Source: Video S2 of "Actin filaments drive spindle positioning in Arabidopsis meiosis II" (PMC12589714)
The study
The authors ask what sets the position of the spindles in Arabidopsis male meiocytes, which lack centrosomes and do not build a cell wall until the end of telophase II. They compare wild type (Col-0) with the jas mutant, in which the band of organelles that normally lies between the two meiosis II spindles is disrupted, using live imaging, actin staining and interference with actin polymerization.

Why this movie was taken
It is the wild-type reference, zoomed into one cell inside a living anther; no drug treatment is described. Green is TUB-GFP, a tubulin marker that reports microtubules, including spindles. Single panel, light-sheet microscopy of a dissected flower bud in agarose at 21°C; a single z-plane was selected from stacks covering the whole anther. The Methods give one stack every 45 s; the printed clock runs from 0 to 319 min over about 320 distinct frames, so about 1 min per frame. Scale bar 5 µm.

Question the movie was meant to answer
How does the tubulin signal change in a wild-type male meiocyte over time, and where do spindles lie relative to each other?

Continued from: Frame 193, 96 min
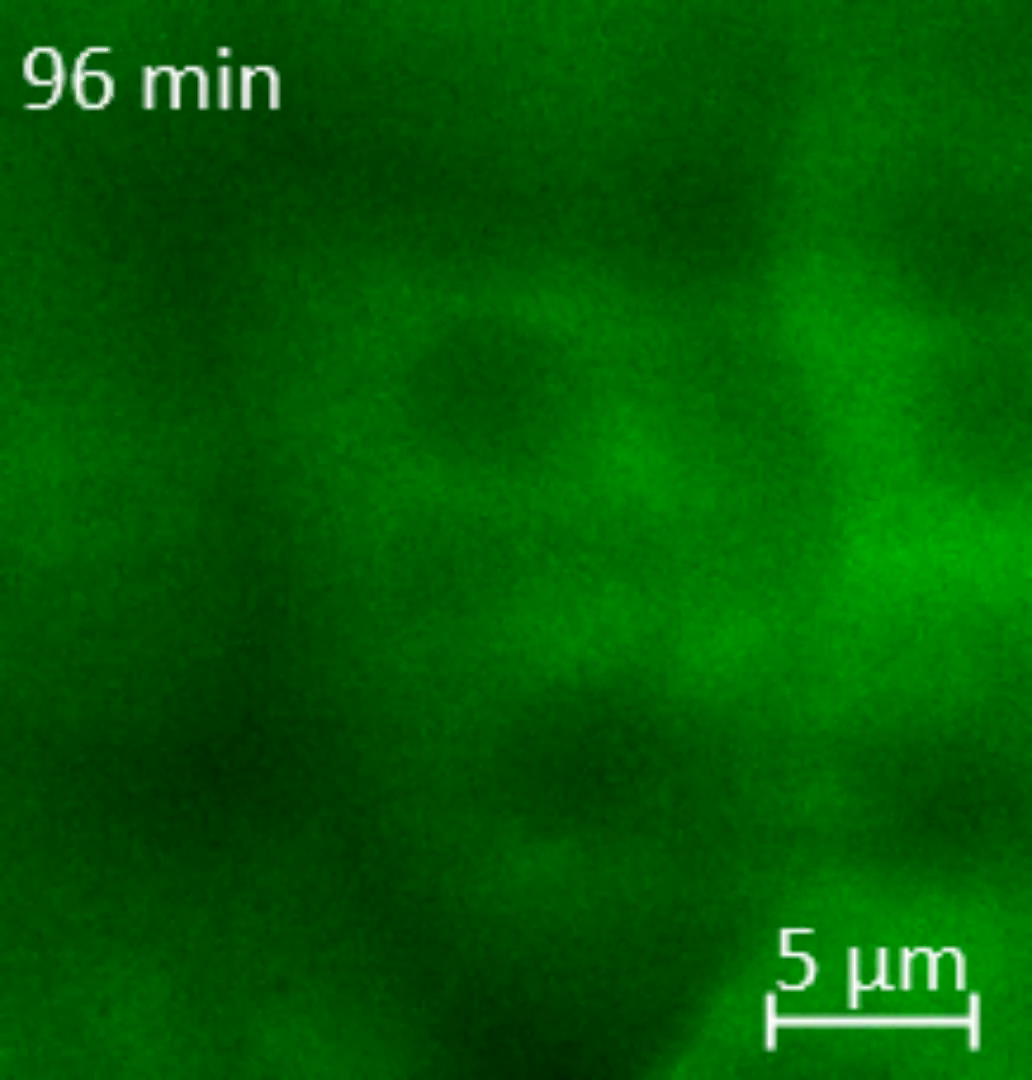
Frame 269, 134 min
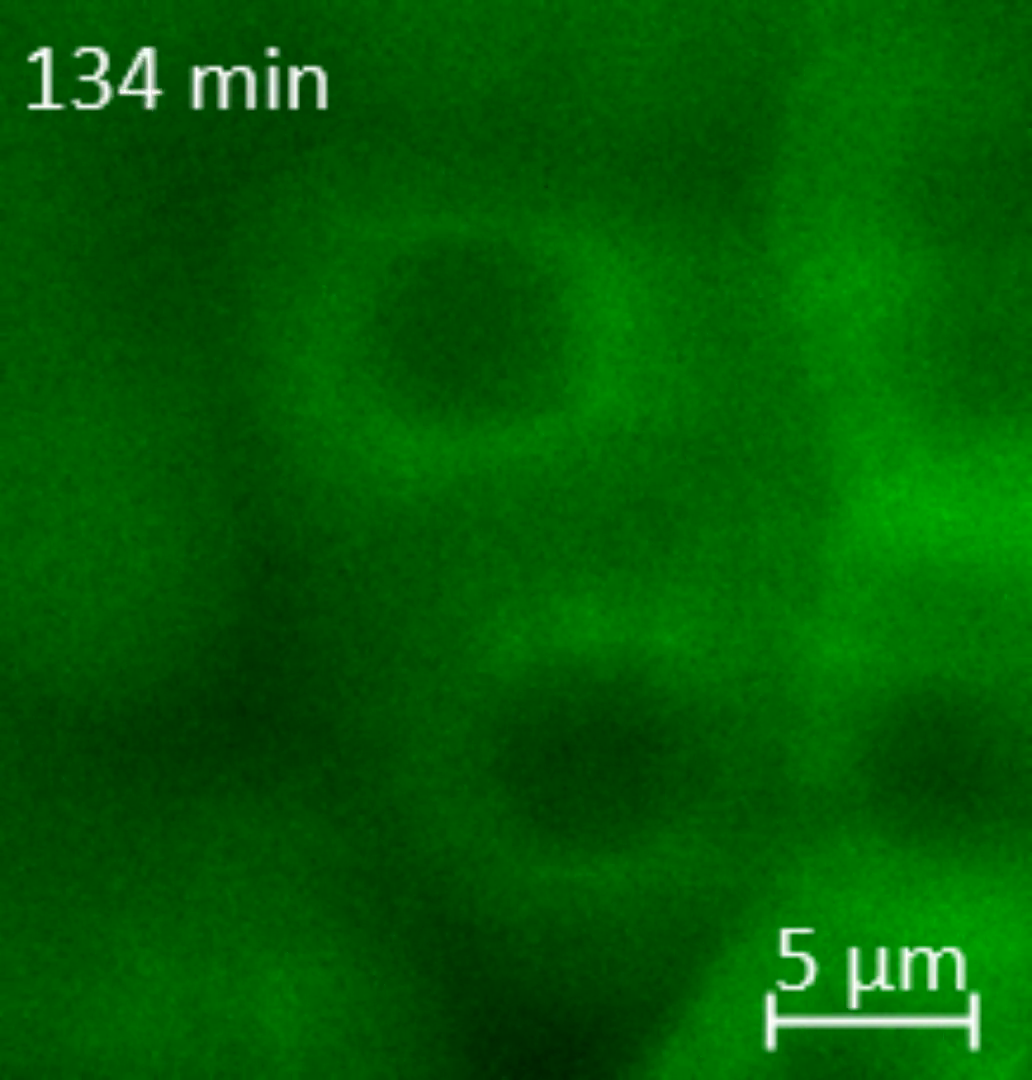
The meiocyte has probably left interkinesis and entered prophase II, with tubulin shifting from the space between its two nuclei to their surfaces. TUB-GFP between the nuclei reaches a low at about 100 min, strengthens by roughly a quarter by 109 min, stays high until about 118 min and then fades gradually, while the neighbouring tapetum holds its signal. At about 108–118 min, short, faint streaks within the haze run roughly from nucleus to nucleus. They probably belong to a loose interzonal microtubule network; other live imaging of Arabidopsis describes central microtubules broadening into a phragmoplast-like structure at this stage (PMC6559805). The streaks are close to the noise, so tubulin-rich cytoplasm around the unlabelled organelles could still account for part of the haze.

Meanwhile both nuclei swell to 4–5 µm and move apart, to about 11 µm between centres at 114–124 min, before settling back to 10–10.5 µm by 134 min. Between 128 and 134 min rims appear around both, more complete on one nucleus and patchier on its sister. Their shared timing suggests a common cell-cycle signal, probably rising CDK activity, acting through one cytoplasm. The dark interiors indicate intact envelopes. The rims resemble the pre-spindle arc of meiosis I, placing microtubules where each second-division spindle will be needed.

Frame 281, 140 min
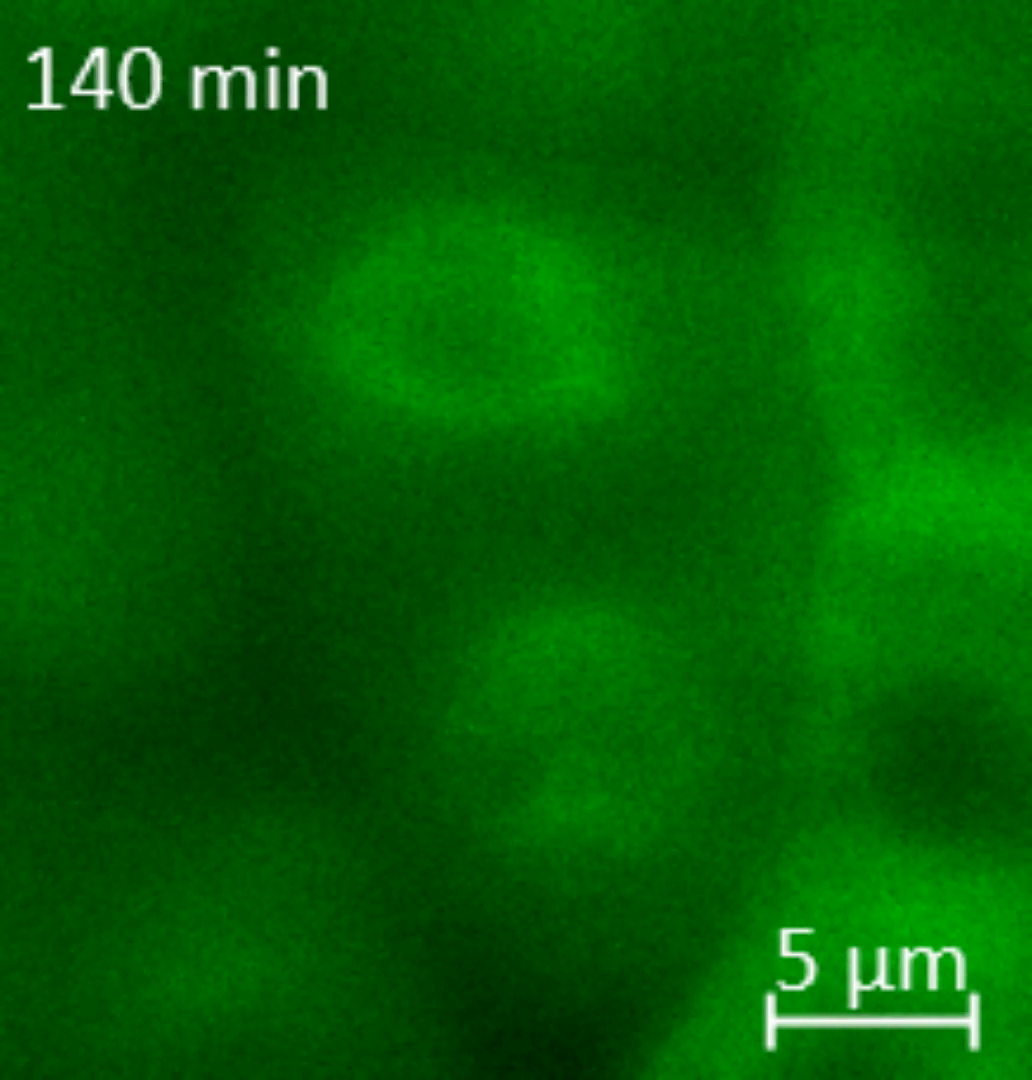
The meiocyte has most likely broken down both nuclear envelopes and begun assembling its two second-division spindles. Until 138 min the interiors stay dark while the TUB-GFP rims remain uneven. The sister with the patchier rim starts to fill at 139 min, and by 140 min tubulin has entered both. This near-simultaneity, with a lag of about a minute at most, supports the idea of one cell-cycle signal acting through shared cytoplasm, and it matches the speed of breakdown in meiosis I.

As the nuclei fill, the cytoplasm between them darkens, so tubulin is probably being drawn into the two arrays. Their centres stay about 10 µm apart, so two separate spindles are being built where the nuclei lay.

One array is already oval, about 7–8 by 5 µm, its long axis roughly across the line joining the two. The other is still round, with brighter patches facing toward and away from its sister. Meiosis I patches did not predict the axis, so neither spindle orientation is settled.

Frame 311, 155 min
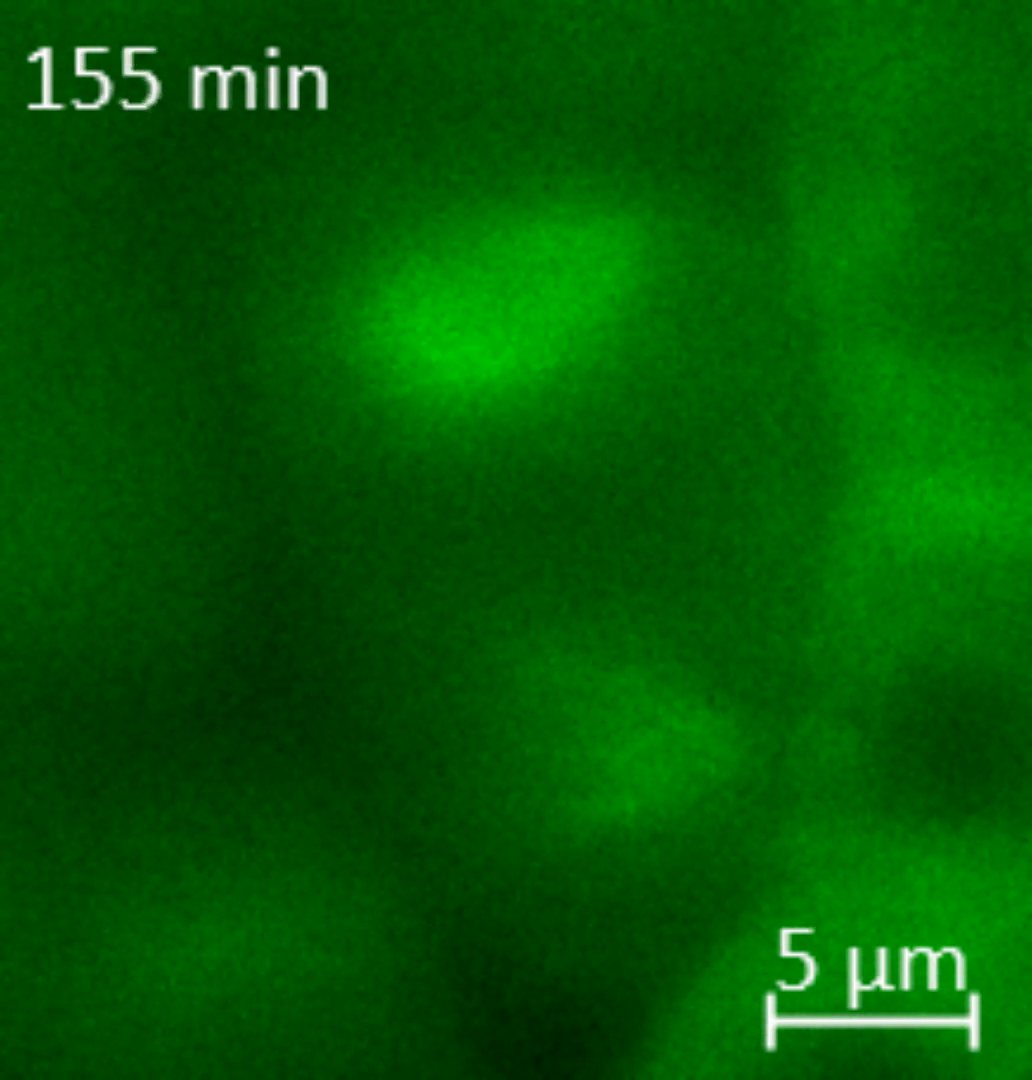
The meiocyte has compacted its two perinuclear arrays into separate second-division spindles, probably in prometaphase to metaphase II. One ring contracts around a dim core at 142 min, forms a narrow rod by 145 min, and is a thick, bright spindle by 148 min. It stays about 7–8 by 4–5 µm through 155 min with only slight tilting, so microtubules have probably been sorted into a bipolar array in under 10 min. The first-division mass also became oval within about 5 min of envelope breakdown but later lost and reset its shape; this spindle keeps its elongation. Smaller chromosomes and less cytoplasm per spindle might make it steadier.

The sister array fills in by 142 min but stays fainter. From 150 min its microtubules converge toward one side, giving a wedge by 155 min. One pole is probably focused while the other lies out of this plane, though delayed assembly could look similar.

The brighter spindle lies nearly perpendicular to the line joining the two. Their centres are 10–11 µm apart across tubulin-poor cytoplasm, where the unlabelled organelle band would be expected. The wedge's tilt leaves their three-dimensional angle unresolved.

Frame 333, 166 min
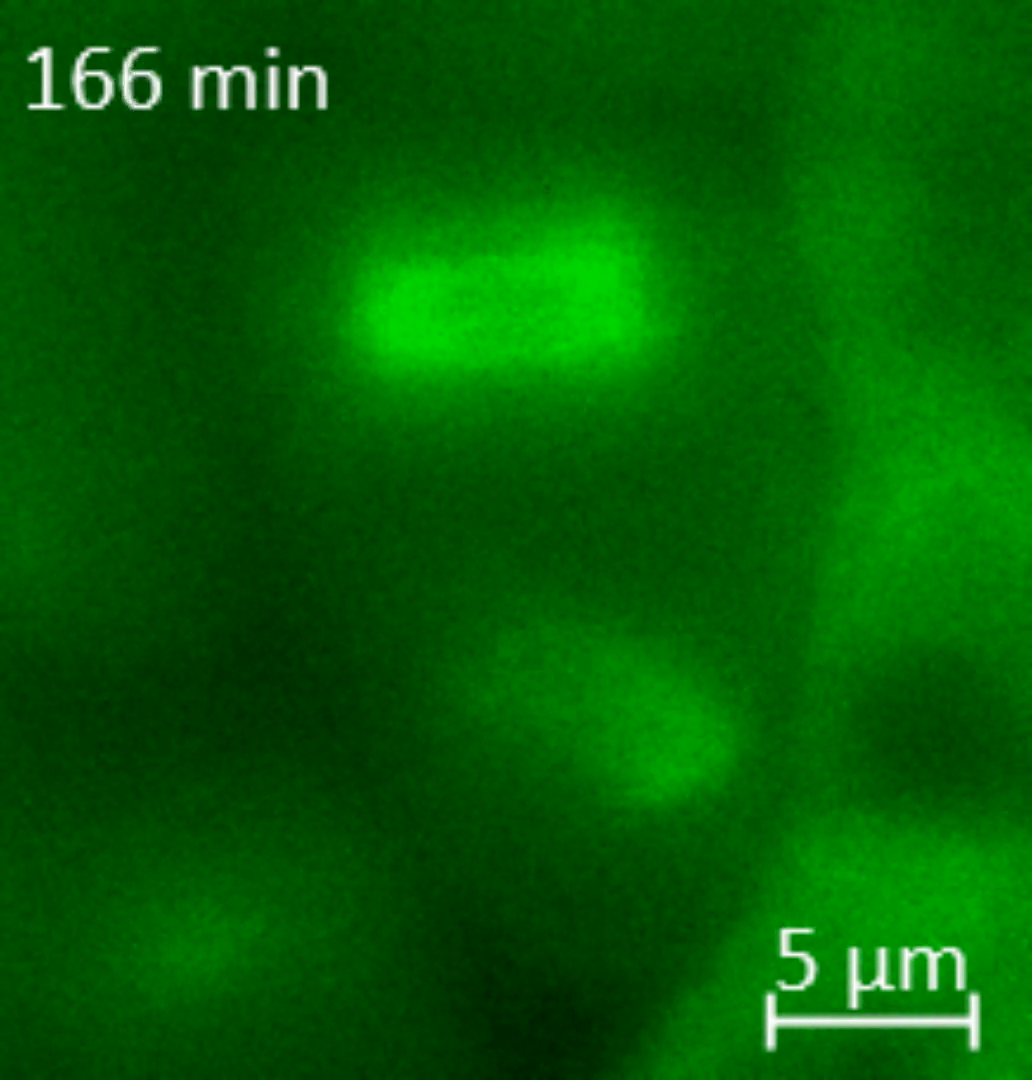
The meiocyte is consolidating its better-focused second spindle into a barrel, probably at metaphase II and perhaps close to anaphase II. Until 159 min this spindle is a soft oval about 7.5 µm long. It shortens to about 6.5–7 µm at 160–164 min while brightening, with TUB-GFP resolving into bundles along its length, and then lengthens again to 7.5–8 µm by 166 min, with blunt, bright ends and a dim core. Its width stays near 4–4.5 µm, so the change is mostly in microtubule density and length. Shortening with brightening would fit microtubules packing tightly at metaphase, and the late lengthening could be the first sliding of anaphase. Broad ends suit acentrosomal poles; chromosomes excluding tubulin may make the dim core. A focus shift could add to the sharpening, and chromosome separation cannot be seen.

The sister spindle shows fibres converging toward one side at 157–158 min and is about 7 µm long by 166 min, still brightest at that end. Its clearer length favours tilt over delayed assembly.

The brighter spindle stays roughly perpendicular to the line joining the two, their centres still about 10 µm apart. In this plane their axes now differ by about 35°, so they are separate but not parallel; their three-dimensional angle is unresolved.

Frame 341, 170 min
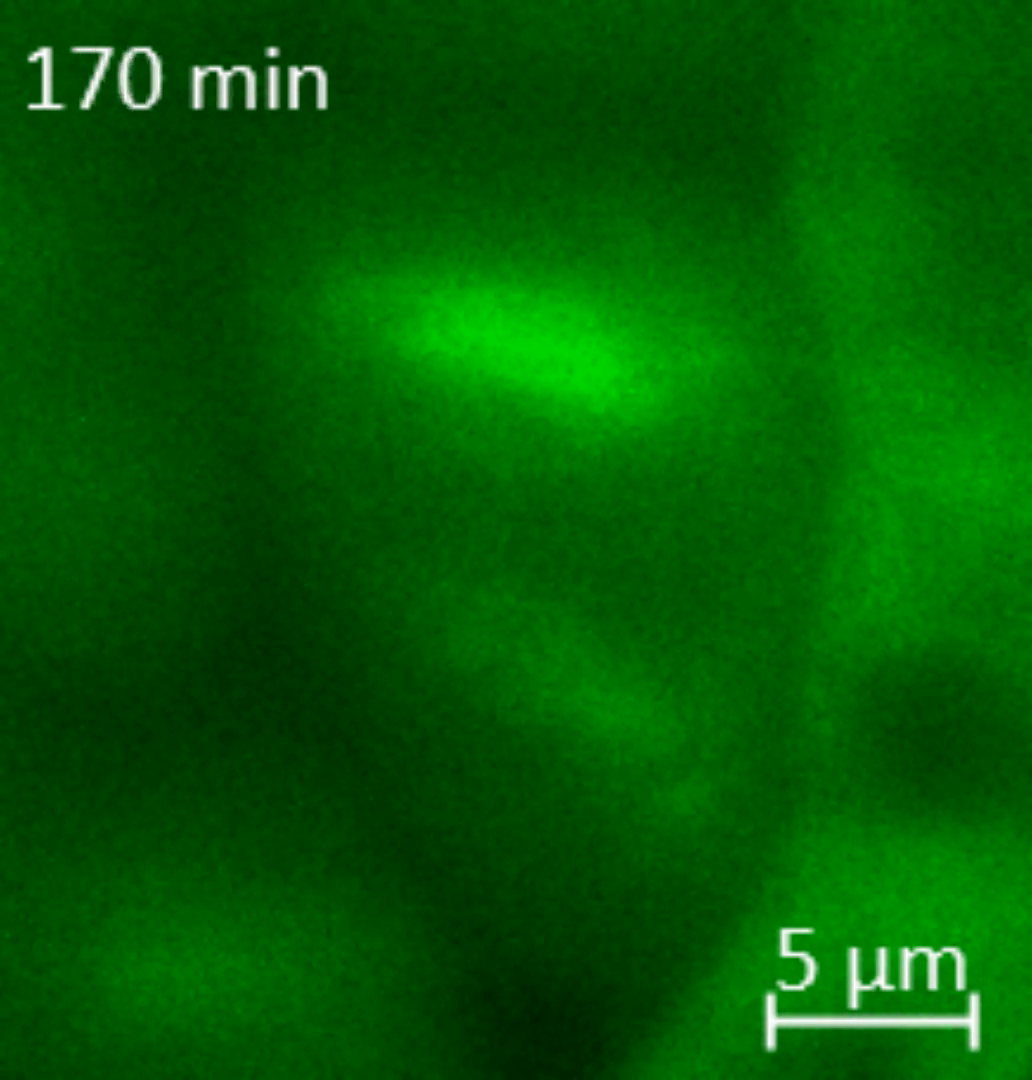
The meiocyte has probably entered anaphase II, with both spindles changing together. By 168 min the brighter spindle has lengthened from about 7.5 to 9 µm, and its dim core has largely filled. By 170 min TUB-GFP is concentrated in a central rod about 2–2.5 µm wide, while fainter tips extend the array to about 10 µm. Shortening kinetochore fibres would dim the ends, while interpolar microtubules bundling and sliding in the midzone would keep the centre bright and elongate the spindle. The same change came before the first-division interzone split, which strengthens this reading, although unlabelled sister chromatids leave separation unproven.

The sister spindle narrows to a faint oblique rod with a weak spot beyond one end, perhaps a remnant of that pole. Its dimming could be fibre loss or partial exit from the plane.

The brighter spindle swings by nearly 20°, reducing the in-plane angle between the axes to roughly 20°, so orientation was not fixed at metaphase. The spindles stay separate, but their centres draw closer, from about 10 µm at 166 min to 8–8.5 µm at 170 min. Both may shift as they elongate inside a confined cell, or more of the tilted sister may be entering the plane on its near side.

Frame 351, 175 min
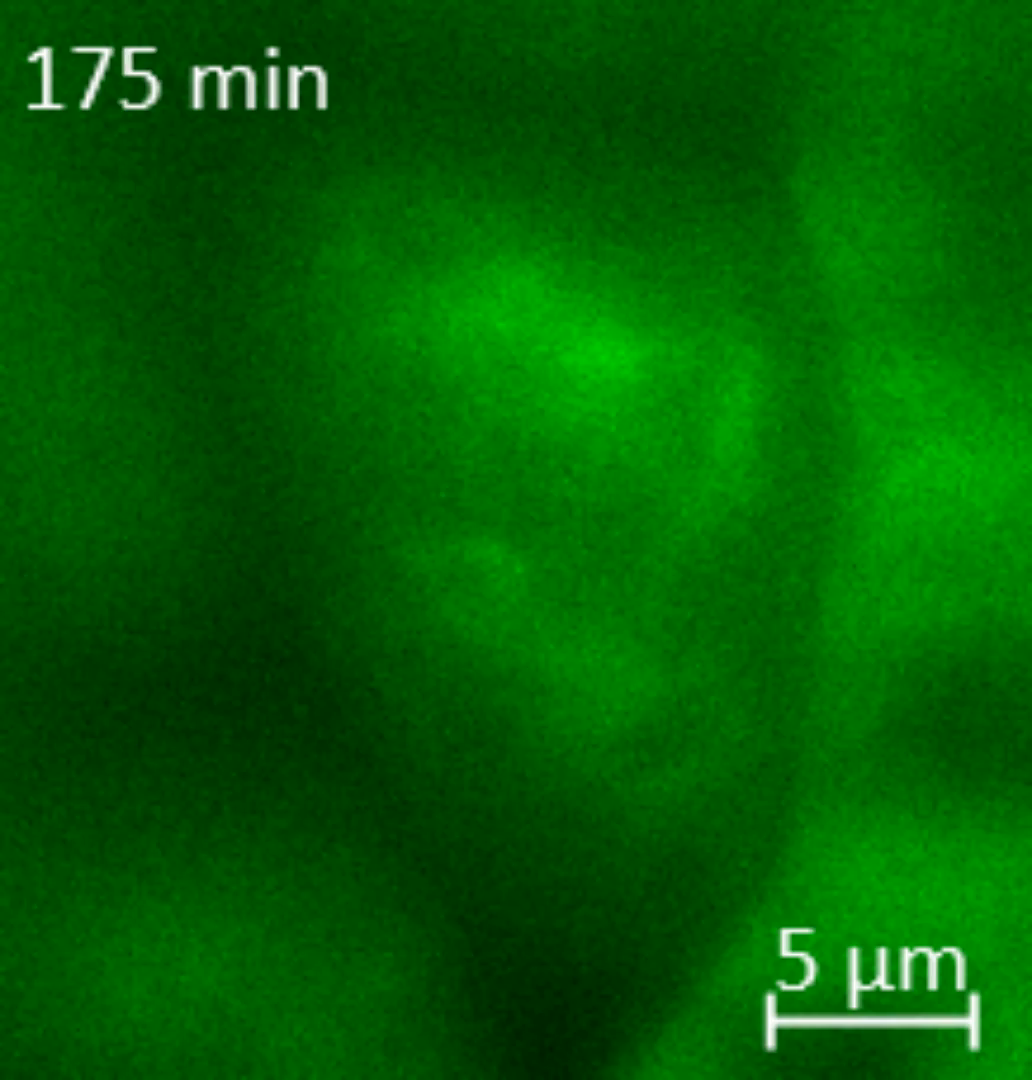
The meiocyte has probably passed from anaphase II into telophase II, reorganising both spindles into interzonal arrays between newly separated chromatid sets. From 170 to 172 min the brighter spindle's rod shortens to about 6 µm while TUB-GFP appears beyond one end. By 174–175 min the rod has dimmed and split into two lobes, and the distal spot has become an arc about 3–4 µm long near the cell edge. A dim gap lies between lobe and arc, probably a chromatid set excluding tubulin, with microtubules growing on its polar face. The same sequence followed anaphase I, which strengthens the anaphase II reading at 170 min.

The sister's rod brightens slightly, broadens into two patches and gains a faint outer arc by 174–175 min, so both divisions advance nearly together.

The cytoplasm between the two arrays brightens as the rod fades. Tubulin released from spindle fibres could explain this, as could early microtubules spreading from the new nuclei; no fibres are resolved. The arrays remain separate but continue to close up: their centres are only about 6.5–7 µm apart by 174–175 min, with in-plane axes now roughly 10–15° apart. The sister array has shifted by about 2 µm toward its partner since 170 min. The spacing seen through metaphase is therefore not rigid once the chromatids separate, unless tilt out of the plane exaggerates the shift.

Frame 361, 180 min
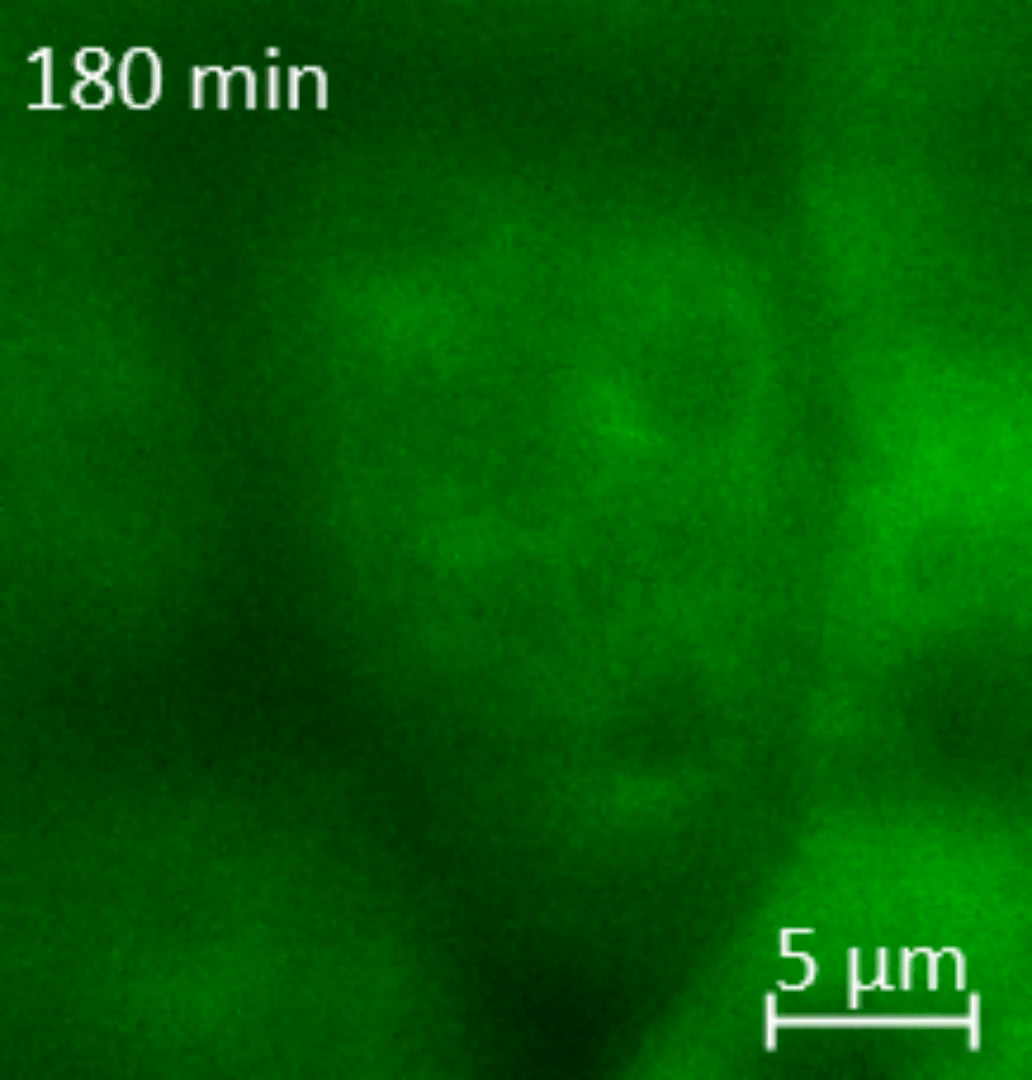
The meiocyte is dismantling what remains of its second-division spindles in telophase II, while the chromatid sets probably start forming nuclei. The brighter interzone first loosens into a broad band at 176–178 min, then drops sharply by 179 min. Its centre clears first, leaving two TUB-GFP patches about 6 µm apart, so microtubules persist longest near the chromatid sets. The sister array fades sooner, to weak patches by 178 min. This matches the roughly four-minute fade after anaphase I.

Beside the brighter remnant, the dim gap rounds into a disc about 3 µm across with a faint rim, which supports reading it as a chromatid set. A smaller disc, capped by a polar arc, appears at the corresponding end of the sister array, about 8–9 µm away. Re-forming envelopes probably exclude tubulin from both. The other two expected nuclei are not resolved, perhaps because they lie outside this plane.

The cytoplasm now holds even, diffuse signal, probably released tubulin available for arrays between nuclei. No such array or dividing wall is distinguishable yet.

